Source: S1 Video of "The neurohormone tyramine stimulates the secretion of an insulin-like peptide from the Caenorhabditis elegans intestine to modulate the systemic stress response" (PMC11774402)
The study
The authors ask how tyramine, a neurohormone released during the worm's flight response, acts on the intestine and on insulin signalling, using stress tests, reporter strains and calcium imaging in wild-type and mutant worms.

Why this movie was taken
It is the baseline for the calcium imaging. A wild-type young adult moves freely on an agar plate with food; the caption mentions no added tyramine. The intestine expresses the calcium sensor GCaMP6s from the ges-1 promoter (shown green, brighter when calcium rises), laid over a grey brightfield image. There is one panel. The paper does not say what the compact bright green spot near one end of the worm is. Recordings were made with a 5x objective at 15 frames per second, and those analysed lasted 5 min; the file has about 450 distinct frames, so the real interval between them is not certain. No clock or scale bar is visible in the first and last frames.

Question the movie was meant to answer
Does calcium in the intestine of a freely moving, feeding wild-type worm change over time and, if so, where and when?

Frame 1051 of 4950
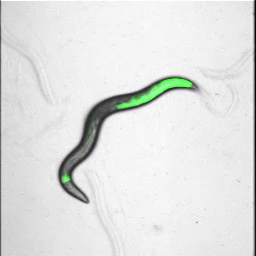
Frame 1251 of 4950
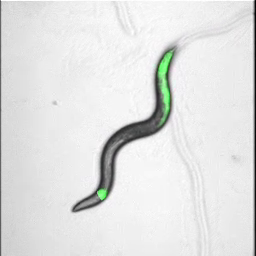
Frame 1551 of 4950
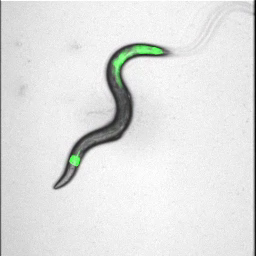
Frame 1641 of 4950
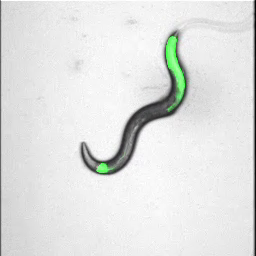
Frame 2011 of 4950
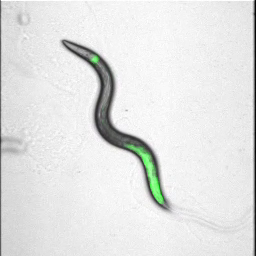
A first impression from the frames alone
The front-end spot joins each wave, then falls below its own resting level and recovers about 24–31 s after the wave. Seen: the spot merges with the lit front gut at each wave. It is then clearly smaller than before the wave (1051, 1092, 1990, 2011, 2760, 3786, 4556, 4684) and larger again by 1251, 2118, 3914 and 4881, while posterior signal is still falling. Recovery falls about 350–470 frames after front-gut lighting, or 24–31 s if images run at 15 per second. A constant marker should not do this. Per-frame display scaling is unlikely because the spot is large at 2503 and 4311, when the posterior is also full. Inference: ring-1 cells hold high calcium at rest and undershoot after each wave through emptied stores, strong reuptake or reduced entry. A cytosolic pH change lowering GCaMP fluorescence is also possible, since other work describes acid transitions in the front gut lumen during the defecation cycle. If ring 1 secretes peptides, the dip could be a repeated pause in secretion.

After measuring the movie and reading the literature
Front gut glow dips after every calcium wave
In one feeding worm, the brightly glowing front end of the gut brightened with each of five calcium waves, then dropped below its usual glow and climbed back while the rear gut was still fading.

Three tests that would settle the cause could not be run: a red reference, a cytosolic pH sensor and the raw data. What follows is one untreated worm.

Every 50-65 s a calcium wave sweeps the worm gut from tail to head and drives defecation. A compact bright spot sits where the pharynx meets the intestine, most likely the first ring of gut cells. The first reader said it joins each wave, sinks below its resting level and recovers. That is right in 5 of 5 waves.

I straightened the worm and tracked the spot. Wave times match by eye those of the Fig 5A wild-type kymograph, so 15 file frames per second is real time and that panel is very probably this worm. After each wave the displayed signal falls to 0.38-0.54 of its pre-wave level, lowest at 18-22 s after front-gut lighting, half recovered at 26-33 s and 90% recovered at 30-46 s, somewhat later than the reader's 24-31 s. Brightness falls as well as size. The posterior keeps fading while the spot recovers, in 5 of 5, which excludes whole-picture scaling.

Several results limit this. Edge sharpness is lower in 5 of 5 dips, so defocus may add to the depth. The shift test was not decisive. Display clipping distorts the depth. The rebound is absent in 0 of 4 other movies' favour: none shows it (0-6% of the next peak, against 51-53%), although all four are tyramine-treated and cannot serve as repeats. Of six untreated wild-type kymographs in the paper, two show the dip clearly, one of them very probably this worm; two are doubtful and two show little. It may not be general.

The spot is not a constant marker: it peaks with gut waves in S3, S4 and S5, and is dark between waves in S5, the itr-1 mutant. Calcium is the simplest reading of the dip. But intestinal cells also acidify each cycle, and acid dims GCaMP. The luminal acid pulse is too short (3-7 s); cytosolic recovery was not compared. Store depletion, reuptake, reduced entry and a pause in secretion are untested. Cells behind the spot lie at the display floor, so the first ring may not be unique.

The paper plots the pattern but does not mention it in the passages read. Open-access searches found no description, nor did the passages opened in four other papers; older subscription papers were not read. New here are the timing and the opposite course of the posterior. The nuclear mCherry already in this strain and the deposited kymographs would show whether it is calcium and how common it is.

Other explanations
1. Cytosolic acidification dims GCaMP. For: intestinal cells acidify at each posterior contraction (PMC9374441); acid dimming of GCaMP is established knowledge. Against, weakly: the luminal acid pulse beside the first ring lasts 3-7 s (PMC6952083) while the dip spans about +9 to +30 s, but cytosolic pH recovery was not compared. About 0.25. 
2. Head tilt or defocus after the motor program. For: sharpness lower in 5 of 5 dips. Against: brightfield under the spot is within about 92-104, recovery timing repeats, and the paper's maximum-across-width kymograph also dims; that plot is from the same focus, so this last point is only partial. About 0.15 as main cause; likely some contribution to depth. 
3. Display scaling. Against: spot and posterior move in opposite directions; the dip is in the Fig 5A colour plot. About 0.02. The display floor exaggerates depth. 
4. Constant marker or autofluorescence. Against: dark at rest in S5, peaks with waves in S1, S3, S4, S5. About 0.03; a small steady component is possible. 
5. Not special to the first ring. Cells behind it lie at the display floor between waves (median excess 0-2), so an undershoot there would be unseen. Not excluded.

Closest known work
Nearest: PMC11774402 (opened), which plots the same pattern, very probably from this recording, without describing or measuring it in the text read. Left as new: the measured timing and depth of the first-ring undershoot, and its recovery while the posterior still falls, in one worm. 
PMC9374441 (opened by passage): posterior int9 calcium and cyclic intracellular acidification; no front-ring calcium in the passages read. 
PMC9120479 (opened by passage): GCaMP6f gut waves along the body axis in moving worms; no front-ring undershoot in the passages read; its figures were not seen. 
PMC6952083 (opened by passage): 3-7 s luminal acid pulse beside the first ring about every 50 s. 
PMC13675006 (opened by passage): INT1 is a distinct compartment by translated genes; no INT1 calcium passage found. 
PMC4657007: search abstract only. Teramoto and Iwasaki 2006 and other subscription papers not read.

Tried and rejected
Rejected: display scaling, size change from saturation alone, constant marker. No matching brightfield change. Not rejected: partial defocus, since sharpness falls in 5 of 5 dips. The circular-shift null was weak and is not used as proof. In a check the wave-4 minimum of 90 is a tracking gap. S2 before 90 s was left out. Undershoot behind the spot could not be tested because of the display floor. Figures could not be digitised, so they are read by eye.

